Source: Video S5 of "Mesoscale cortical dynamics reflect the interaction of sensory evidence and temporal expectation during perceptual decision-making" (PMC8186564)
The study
The authors train head-fixed mice to lick for soy milk when a noisy drifting grating (mean 1 Hz) speeds up for a sustained period. They image calcium across the dorsal neocortex to separate activity linked to the visual evidence from activity linked to carrying out the response.

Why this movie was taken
It shows activity aligned to correct (hit) licks. Mice express GCaMP6s in excitatory cortical neurons (Camk2a-tTA x tetO-GCaMP6s), imaged wide-field through the skull with correction for blood-flow signals. These are averaged maps, not raw video: mean Z-scored fluorescence, with the mean of the 2 s before the lick subtracted. Red is above and blue below that baseline (colour bar -2 to 2). Black lines are Allen atlas area borders; areas are not named in the frames. Five panels, left to right, show changes to 1.25, 1.35, 1.5, 2 and 4 Hz (small to large). The clock in the title is ms from lick onset; imaging was 25 Hz after correction (40 ms per frame). Playback 0.5x. Scale bar 1 mm.

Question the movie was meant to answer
Where and when does cortical activity change around a correct lick, and does this depend on the size of the speed change?

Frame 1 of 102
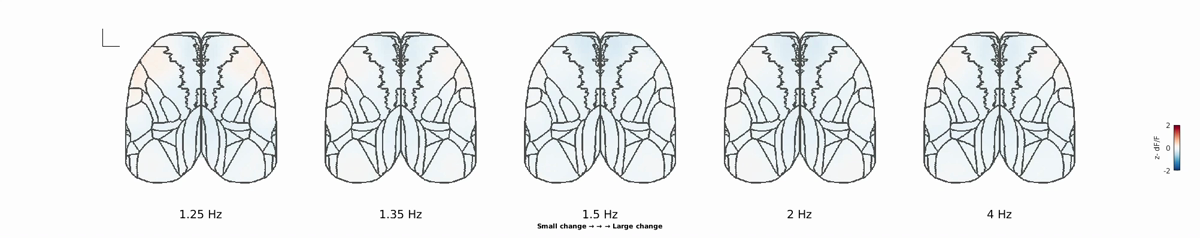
The mouse's dorsal cortex is holding near its pre-lick baseline, with no organised response yet in any of the five conditions. Going by atlas shape, secondary motor cortex lies along the frontal midline, primary motor cortex lateral to it, then somatosensory cortex with its face and limb fields. Retrosplenial cortex flanks the posterior midline, and primary visual cortex with its ring of higher visual areas fills the back.

When excitatory neurons fire, calcium enters and GCaMP6s brightens, so each map reports pooled population activity, including dendrites and axons, smoothed by the indicator's slow kinetics. In this task visual areas should carry the noisy speed signal, and frontal and orofacial motor areas should help turn it into a lick. Comparing weak with strong changes around the same action asks which activity follows the evidence and which follows the response.

Medial frontal cortex now sits slightly below baseline in every condition, most clearly at 1.5 and 2 Hz, while lateral motor and face somatosensory cortex is slightly above it, chiefly at 1.25 Hz. Because the subtracted baseline is the mean of the 2 s before the lick, a frontal deficit, if this frame falls early in that window, would imply a later rise before licking. The lateral excess may reflect residual orofacial movement or averaging noise.

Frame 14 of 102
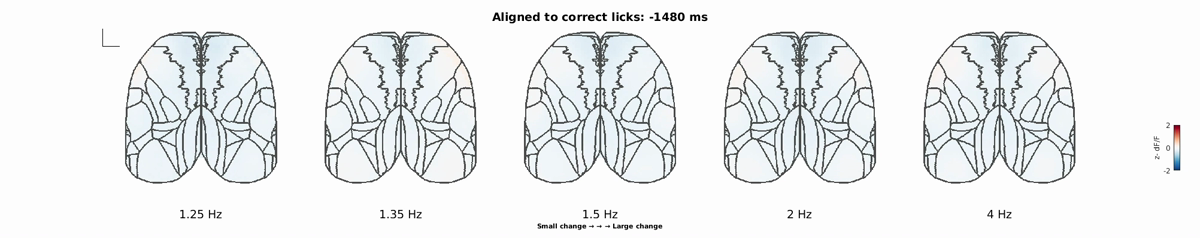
The cortex is still quiet about 1.5 s before the lick, and the only clear change is that the faint lateral motor and face somatosensory excess at 1.25 Hz fades to baseline over roughly the first 400 ms. A decay this gradual would fit excitatory neurons falling silent while GCaMP6s slowly releases its calcium, perhaps after an earlier orofacial movement. Averaging over few hits on the hardest trials could also produce it.

The clock puts the first frame at about −2,000 ms, the start of the baseline window. Medial frontal cortex stays slightly low in all five conditions, and most of the dorsal cortex is faintly low too. Since the window averages to zero, activity must rise above this level before the lick.

Visual areas do not yet separate weak from strong changes. Because time is counted from the lick, the frames do not show when the grating sped up; on strong-change trials, where reactions are usually faster, it has probably not yet done so.

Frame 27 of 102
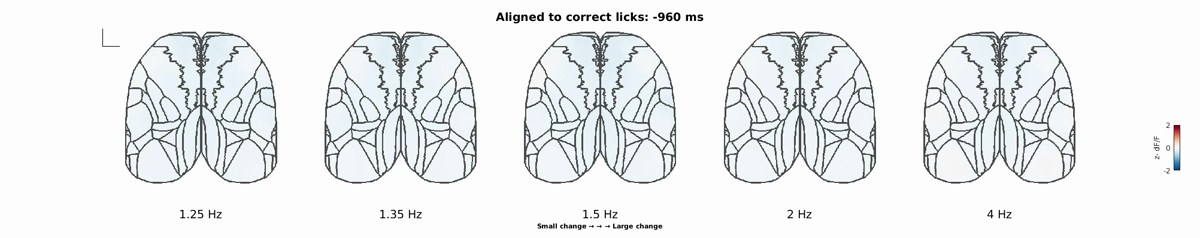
About a second before the lick, the cortex is still withholding any organised response, and no rise toward action has begun. Lateral motor cortex at 1.35 Hz loses its faint excess by about −1,200 ms and joins the rest of the dorsal cortex slightly below baseline. Medial secondary motor cortex remains the lowest region, most clearly in the three weaker-change conditions. This could reflect a quiet, lick-withholding state, but a larger rise later in the baseline window would produce the same offset by subtraction.

Visual cortex shows no clear grading with change size. On weak-change trials, where reactions are usually slower, the grating has probably already sped up on many trials. Any visual response must then be small, or blurred because its timing varies relative to the lick. On 4 Hz trials the change has probably still not happened, so their flat map says little about how strong evidence is encoded.

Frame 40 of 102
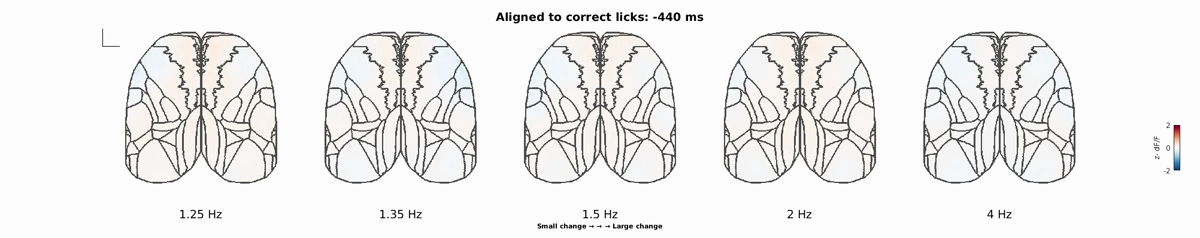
The cortex now starts to move toward action, and medial secondary motor cortex leads. After staying low until about −700 ms, its excitatory population drifts upward, crosses baseline near −520 ms (first at 1.5 Hz), and by −440 ms is weakly above it at every change size except 4 Hz. This supports the first note's idea that the frontal deficit foretold a later rise.

The anterolateral part of primary motor cortex and the neighbouring mouth field stay flat or slightly low while the midline rises, lowest in one hemisphere at 1.35 Hz. Medial neurons may be building a decision or preparatory signal while orofacial output is held back; a larger, later lateral rise could also leave this offset by subtraction.

At 4 Hz the cortex lags, barely reaching baseline. In the study's change-aligned maps, frontal activity reaches its lick-time level about 0.56 s after a change to 4 Hz but over 1 s after one to 1.25 Hz, so at 4 Hz the grating has probably only just sped up. That argues against a fixed pre-lick timer. Visual and retrosplenial areas drift up only faintly, without clear grading by change size.

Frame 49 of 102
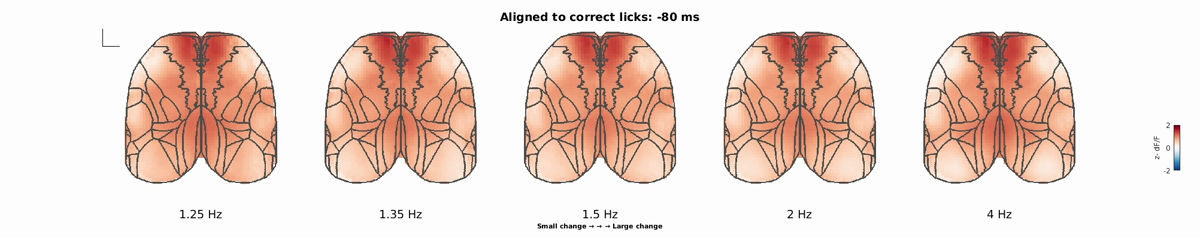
The cortex now commits to the lick: the medial secondary motor rise accelerates into a bilateral surge, and most of the dorsal cortex joins it. Medial frontal neurons remain the strongest at −80 ms, while retrosplenial cortex follows within several tens of milliseconds, and parietal and limb sensorimotor areas climb steeply after about −320 ms. Long-range excitation from frontal cortex, or shared thalamic and arousal input, could produce such a broad rise. Tongue and jaw movement probably begins before the detected lick, so the latest part may include movement signals.

Within motor cortex, activity appears progressively from medial to lateral. The coordinates used for the anterior lateral motor area, which other work ties to lick planning, and for primary tongue-jaw motor cortex (PMC8285666) would place the first on the lateral flank of the frontal focus, rising about 80 ms after its core, and the second farther out, rising near −200 ms. The most lateral primary motor cortex stays near or below baseline until about −200 ms and is only weakly active by −80 ms, so it does not lead the response.

At −240 ms 1.25 Hz is ahead and 4 Hz behind, but frontal activity at 4 Hz then rises more steeply and nearly catches up. This fits a common response process launched closer to the lick when evidence is strong. Primary visual cortex does not catch up: by −80 ms it is strongest at 1.25 Hz and weakest at 4 Hz, and at 4 Hz a patch in its middle lags the visual cortex around it. In the study's maps of brief speed fluctuations without licks, fast samples lower a patch in this part of visual cortex, so this is probably visual evidence with an inverted sign.

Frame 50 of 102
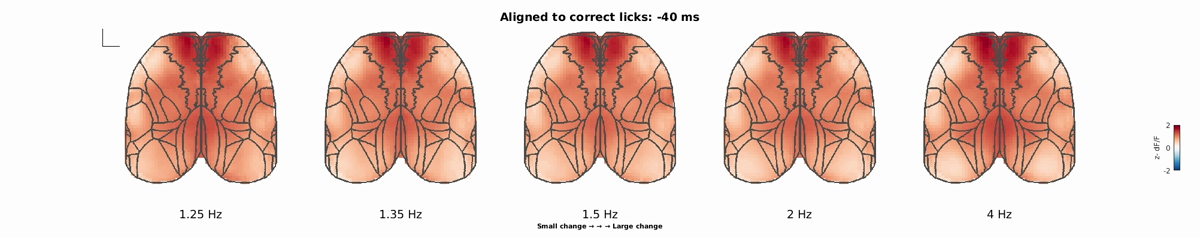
Medial secondary motor cortex is still accelerating in the last moments before the lick, and 4 Hz, the last condition to start, now has a frontal peak at least as strong as any other. Within 40 ms its bilateral frontal focus makes its steepest step of the rise and approaches the top of the scale. Because GCaMP6s integrates calcium and lags spiking, a step this steep implies that many excitatory neurons were already firing hard over the preceding tens of milliseconds.

The rest of the dorsal cortex climbs with it. Retrosplenial, parietal and limb sensorimotor areas strengthen together at every change size, as expected from a brain-wide action or arousal signal. Lateral orofacial motor cortex and the mouth field are still among the weakest areas, but they now climb almost as fast as frontal cortex, so the orofacial circuit is switching on just before tongue contact, probably with early tongue and jaw movement.

Primary visual cortex gains less and keeps its reversed order, strongest at 1.25 Hz and weakest in its middle at 4 Hz. Strong evidence therefore gives no visual excess in this lick-aligned average, but a relative visual deficit.

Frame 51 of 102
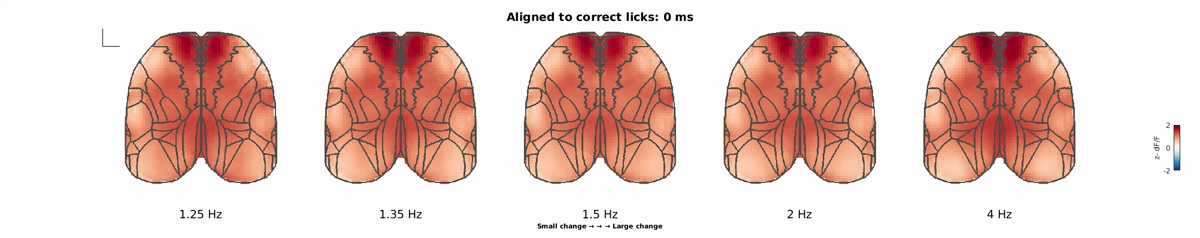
Medial secondary motor cortex stays at the head of the population surge right up to the detected lick, with no sign of a plateau, although its rise begins to slow. In these last 40 ms its bilateral focus strengthens and broadens toward lateral frontal cortex at every change size, and at 4 Hz its core reaches the top of the scale, so its true peak may be clipped. GCaMP6s lags spiking, so this signal mostly reports firing before tongue contact. Soy milk reward therefore cannot explain it, although the start of tongue and jaw movement still could contribute.

Retrosplenial, parietal and limb sensorimotor areas keep climbing together. The lateral face somatosensory field, probably nose, the mouth field and lateral orofacial motor cortex gain as much as frontal cortex at this step, perhaps through feedback from orofacial movement or a motor copy, but lateral orofacial motor cortex remains among the weakest areas.

Primary visual cortex stays modest, and its middle is still relatively lowest at 4 Hz and highest at 1.25 Hz. The otherwise similar maps across a wide range of evidence at 0 ms support a largely shared response state, with somewhat stronger frontal activity at 4 Hz and a visual signal that falls with speed laid over it.

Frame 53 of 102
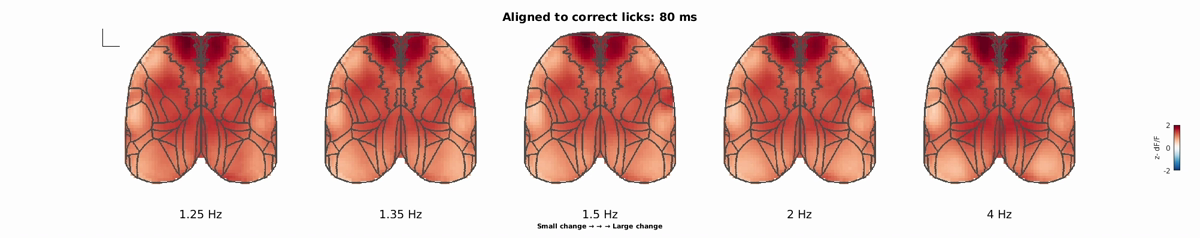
The cortex is now executing the lick, and excitatory activity still climbs 80 ms after its detection. Medial secondary motor cortex reaches the top of the scale in its core at every change size, over the widest territory at 4 Hz. GCaMP6s's slow rise carries some earlier firing into this period, but continuing motor drive probably contributes too.

Limb sensorimotor cortex, including the neighbouring posterior primary motor cortex, gains clearly, as do the parietal border and the mouth field. Retrosplenial cortex, highest at 1.25 and 4 Hz, barely gains, so the widespread component that rose with frontal cortex is already levelling there. The lateral face field, probably nose, is now evident at every change size. Touch and movement feedback can reach cortex within this time, so the maps can no longer be read as purely preparatory. Reward may add little this early.

Lateral orofacial motor cortex keeps gaining but is still comparatively weak, while barrel cortex adds little. Primary visual cortex rises at every change size, but least in its middle at 4 Hz. The motor pattern, with the weakest and strongest evidence among the most active, again favours a shared action state over graded speed coding.

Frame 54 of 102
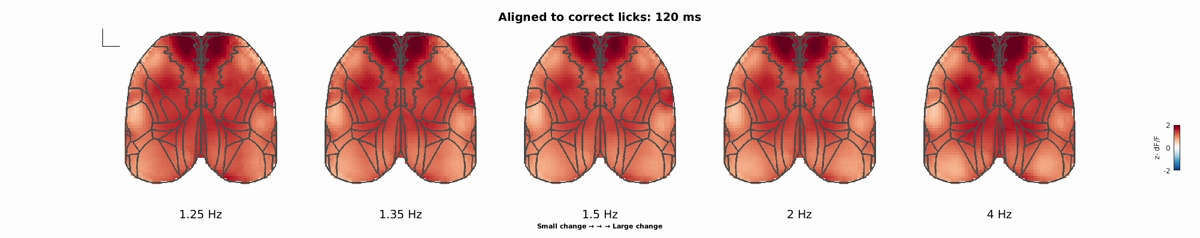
Medial secondary motor cortex is still gaining 120 ms after lick detection, so the frontal population shows no sign of turning over as the action begins. At 1.35 Hz its bilateral focus deepens and widens backward and sideways within 40 ms. Its core is at the top of the scale in every condition, so clipping may now hide differences in their frontal peaks. Mice typically lick about 6 to 8 times per second, so drive for a second lick could be adding to calcium left from the first.

Posterior primary motor and adjoining forelimb sensory cortex strengthens too, more in the same hemisphere at every change size, as does the probable nose field. This selective gain would fit forelimb or postural movement and facial feedback accompanying the lick, though motor copy could contribute.

The mouth field and lateral orofacial motor cortex gain as much as the forelimb focus, as expected if tongue and jaw circuits are now driving and sensing the lick. Barrel cortex and primary visual cortex gain less. The same spatial pattern in motor areas at every change size continues to point to a shared action state.

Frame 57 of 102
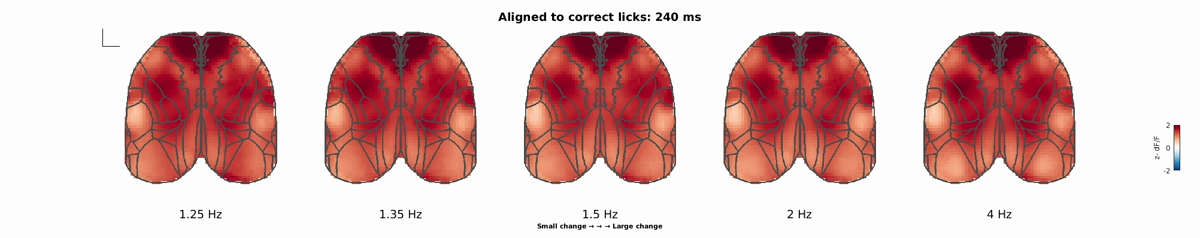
The cortex's shared surge now splits by region: motor, mouth and limb sensorimotor populations keep climbing while retrosplenial and barrel cortex level off. Between 120 and 240 ms a second focus builds steadily across posterior primary motor and adjoining forelimb sensory cortex, nearing the top of the scale at every change size and staying stronger in the same hemisphere. Paw or postural movement during licking could drive it through motor output and body feedback. One-sided limb use could explain the asymmetry; a simple brightness difference between hemispheres fits less well, because barrel cortex and the nose field are weaker on that same side.

Medial secondary motor cortex stays saturated and its strong territory widens, so its true peak is hidden. Lateral orofacial motor cortex and the mouth field gain about as much as the forelimb focus, as expected if repeated licking adds calcium faster than GCaMP6s decays. Reward taste and swallowing could now contribute too.

At 4 Hz retrosplenial cortex eases slightly, suggesting that its drive fades before motor drive. Primary visual cortex still creeps upward, more after weak changes than at 4 Hz, whereas the similar motor pattern across change sizes favours action execution over graded evidence.

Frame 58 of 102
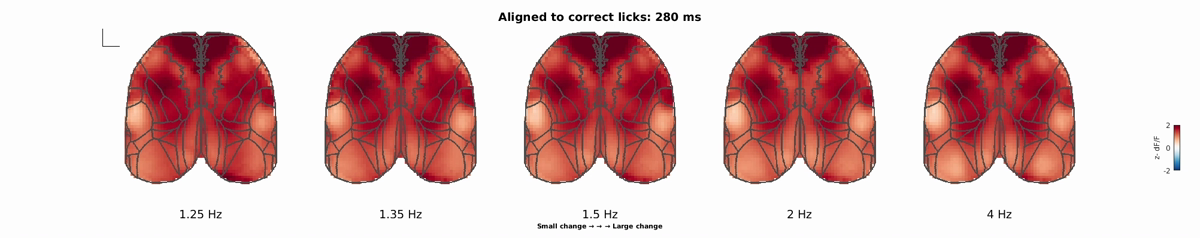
Motor and sensorimotor populations are still gaining 280 ms after the lick, and the largest step within these 40 ms belongs to mouth territory: the mouth field and adjoining lateral orofacial motor cortex strengthen at least as much as the limb focus. This fits a lick bout in progress, with each tongue cycle adding motor drive, touch and swallowing signals before GCaMP6s has decayed. At 1.25 Hz posterior primary motor and forelimb sensory cortex also strengthens in both hemispheres, and the gain reaches the adjoining hindlimb and trunk territory. The hemisphere that led before still leads. Growth across the body map would fit a postural or limb adjustment during licking.

The probable nose field also strengthens, whereas neighbouring barrel cortex stays weak and holds or eases slightly. This contrast argues against a uniform arousal signal and suggests selective body and facial drive, although paw and face movements are not visible here.

Retrosplenial and visual cortex edge up after weak changes but hold level at 4 Hz. Medial secondary motor cortex remains clipped and its strong territory edges backward. The weakest evidence still produces a full motor response, as expected for execution-related activity.

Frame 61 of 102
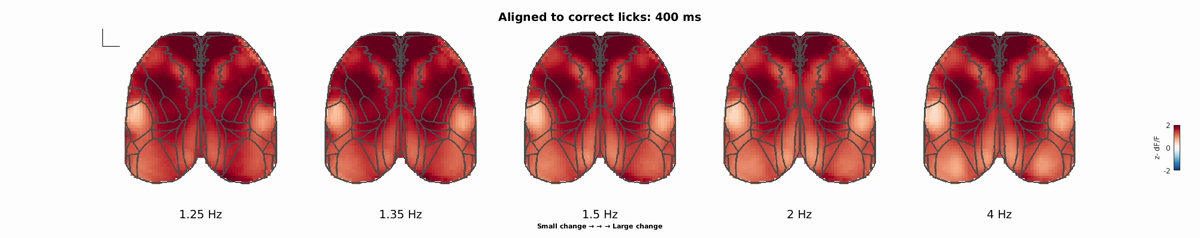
Motor, mouth and limb sensorimotor populations are still building 400 ms after the first lick, so cortical activity long outlasts one tongue movement. The posterior primary motor and forelimb focus grows steadily at every change size. Parts of it reach the top of the scale in the leading hemisphere from about 280 ms, most widely at 1.35 Hz, where the other hemisphere nearly catches up by 400 ms. Hindlimb and trunk fields strengthen with it, as does the neighbouring parietal border. Continued licking, with about one or two more cycles likely by now, plus postural adjustment could sustain this drive, while slow GCaMP6s decay lets calcium accumulate. The mouth field gains more than the limbs, and lateral orofacial motor cortex rises with it, though it stays below its neighbours. Barrel cortex remains weak.

The late limb response is broadest at 1.25 and 1.35 Hz and more restricted at 1.5 to 4 Hz. Longer waiting, different arousal or movement vigour, or baseline subtraction could explain this.

Primary visual cortex shows a cleaner grading: it keeps rising after weak changes but has stopped at 4 Hz, where a pale patch now stands out in its middle in both hemispheres. A fast grating lowering activity in the part of visual cortex that sees it, against the general action-related rise, is the likeliest reading.

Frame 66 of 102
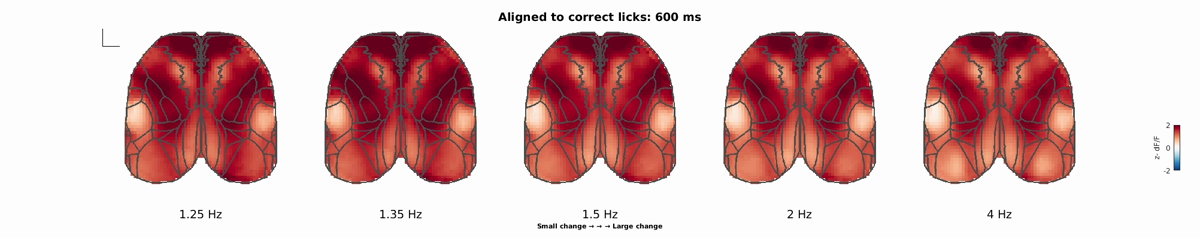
The cortex passes its peak between 400 and 600 ms, and the decline begins selectively. At 4 Hz the saturated territory of medial secondary motor cortex shrinks to about half between 400 and 600 ms, and the posterior primary motor and forelimb focus also eases there. Both hold up better at 1.25 and especially 1.35 Hz, although clipping could hide an early frontal fall. The mouth field does not decline yet.

A strip along the border of secondary and primary motor cortex fades steadily at every change size, reaching its lowest level at 4 Hz, while barrel cortex weakens too. This strip lies close to the coordinates used for primary whisker motor cortex (PMC8285666), which is densely connected with barrel cortex and contributes to driving whisking (PMC5196025), so whisker circuits are probably disengaging while licking and limb drive persist.

A decline over 100 to 200 ms fits reduced firing followed by slow GCaMP6s decay. Primary visual cortex holds its level overall and remains ordered by speed, highest at 1.25 Hz and lowest at 4 Hz, where the patch in its middle becomes still more distinct. Motor differences between conditions may reflect movement vigour or arousal, but this visual one probably still follows the stimulus.

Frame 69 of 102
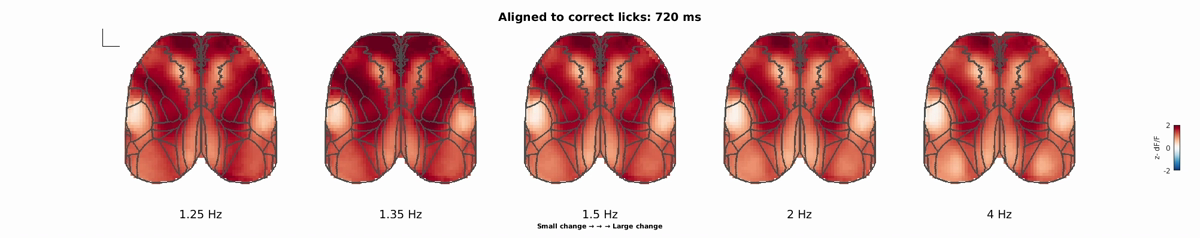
The cortex's post-lick decline now reaches every change size, as medial secondary motor and limb sensorimotor populations ease together. At 1.25 Hz the frontal focus stays near the limit until about 680 ms, then begins to drop below it by 720 ms, while forelimb and hindlimb fields fade gradually in both hemispheres. The 1.35 Hz map holds up best, so the last note's grouping of the two weakest changes no longer fits, and persistence does not simply follow evidence strength.

The border strip between secondary and primary motor cortex keeps weakening, now plainly at 1.25 Hz too, and extends backward. Lateral sensorimotor cortex next to the face fields stays strong, which would fit continued licking and swallowing while the initial action burst subsides.

Retrosplenial and visual areas also ease slightly. Such a slow, shared fall probably reflects reduced firing smoothed by GCaMP6s decay, so residual signal need not mean equally strong ongoing spiking.

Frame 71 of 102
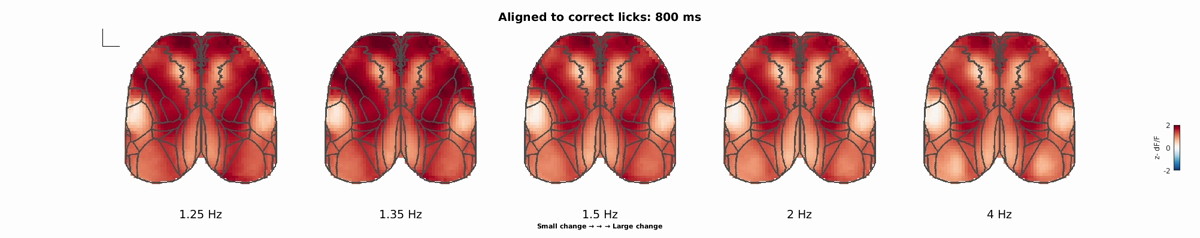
Even 1.35 Hz, the most persistent condition, now joins the decline, so its hold looks like a later or larger peak rather than a separate sustained state. Its medial secondary motor focus drops below the top of the scale in one hemisphere by 760 ms and largely in the other by 800 ms, while forelimb, hindlimb and parietal border fields fade with it. Clipping hid how far above the limit this population had been, so its fall probably began earlier than it appears.

Lateral sensorimotor cortex beside the face fields falls least and is now among the strongest regions at 1.35 Hz. Activity is thus shifting from frontal toward orofacial territory, as would fit continued licking and swallowing after the initial drive to act subsides.

The whisker-motor border strip keeps weakening. Primary visual cortex is palest at 4 Hz and strongest after the weakest change, with the deficit concentrated in a patch in its middle. A deficit this local is unlikely to be arousal or movement; a fast grating that suppresses or adapts the neurons viewing it fits better.

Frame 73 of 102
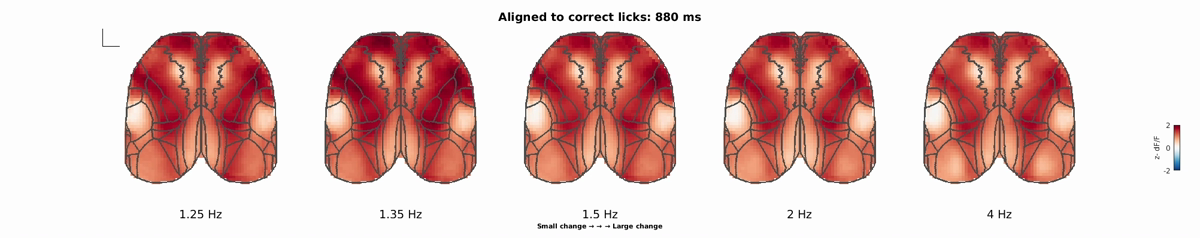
The cortex keeps coming down from the action state, gradually and without any new event in motor areas. Medial secondary motor cortex loses more of its signal, clearly at 1.25 Hz, where both frontal foci weaken step by step from 800 to 880 ms. Forelimb and hindlimb fields also ease. This slow fall fits reduced firing followed by calcium clearance and GCaMP6s decay.

The frontal focus has now fallen below the mouth and forelimb fields and the parietal border in most conditions, although part of it is still near the top of the scale in one hemisphere at 1.35 Hz. The shift toward orofacial territory therefore continues, with body as well as mouth signals persisting, probably from continued licking and posture.

The whisker-motor border strip pales further, and barrel cortex approaches baseline in the same hemisphere at most change sizes. Their low activity together still fits reduced whisker-circuit drive, though whisking is not shown. Primary visual cortex begins to fall after weak changes but hardly changes at 4 Hz, so the visual gap between conditions starts to close.

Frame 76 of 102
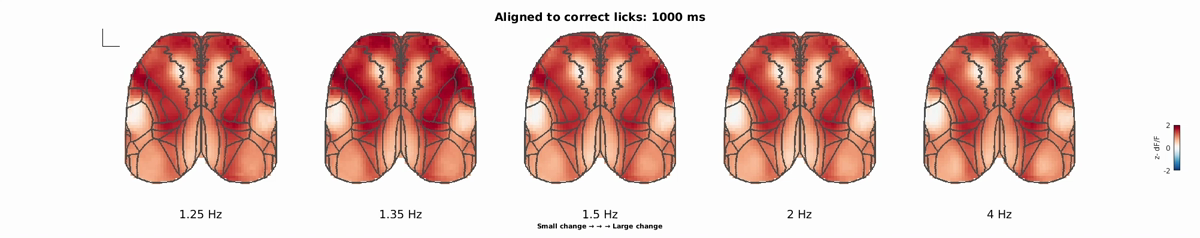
The cortex keeps relaxing from the action state, and the decline leaves orofacial territory more clearly on top. At 1.35 Hz, medial secondary motor cortex and the forelimb and hindlimb fields fade step by step between 880 and 1,000 ms, while lateral sensorimotor cortex beside the face fields stays near the top of the scale.

Because these excitatory neurons carry the same indicator, unequal fading suggests unequal firing: drive has probably dropped in frontal and limb circuits, while mouth-related circuits stay engaged by licking and swallowing. Differences in how far each region exceeded the clipped scale could also contribute.

Primary visual cortex now falls as fast as frontal cortex, or faster, after changes up to 2 Hz, but hardly at 4 Hz. An ending of the changed grating could do this: neurons still driven after a weak change would lose their input, while those held down by the 4 Hz grating would be released. Stimulus timing is not shown, so this remains a guess. Barrel cortex in one hemisphere is almost at baseline, and the whisker-motor strip keeps weakening. The motor pattern shared across change sizes still favours execution over speed evidence.

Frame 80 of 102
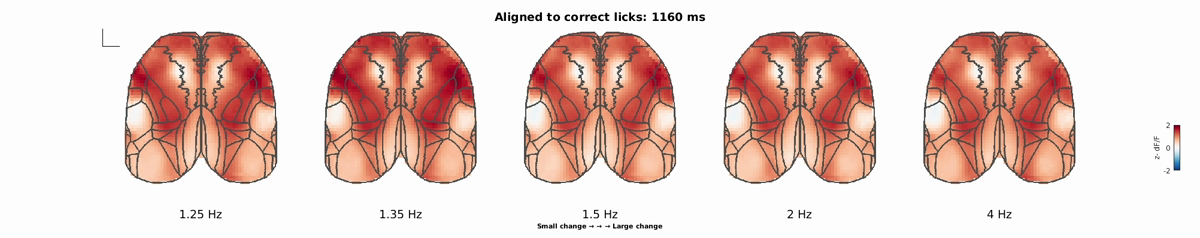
Whisker circuits have returned to about their quiet pre-lick level in one hemisphere, while orofacial circuits stay engaged. Between 1,000 and 1,160 ms barrel cortex on that side slips marginally below zero at 1.5, 2 and 4 Hz, and the core of the whisker-motor strip pales almost to baseline. Zero here is the mean of a window that includes the pre-lick rise, and this barrel field already sat slightly below it while the mouse waited. So small a dip therefore fits simple decay to rest and does not yet show suppression. In the other hemisphere barrel cortex is still above baseline.

Elsewhere the decline is smooth. Medial secondary motor cortex and the limb fields fade at every change size, and the parietal border, which had held up well, now weakens visibly at 1.35 Hz. Lateral sensorimotor cortex beside the face fields also eases but remains the strongest territory, as expected if licking and swallowing continue.

Primary visual cortex drops steeply after weak changes and more slowly at 4 Hz, so the five conditions converge and the pale patch at 4 Hz disappears. The graded visual signal that accompanied the lick has gone.

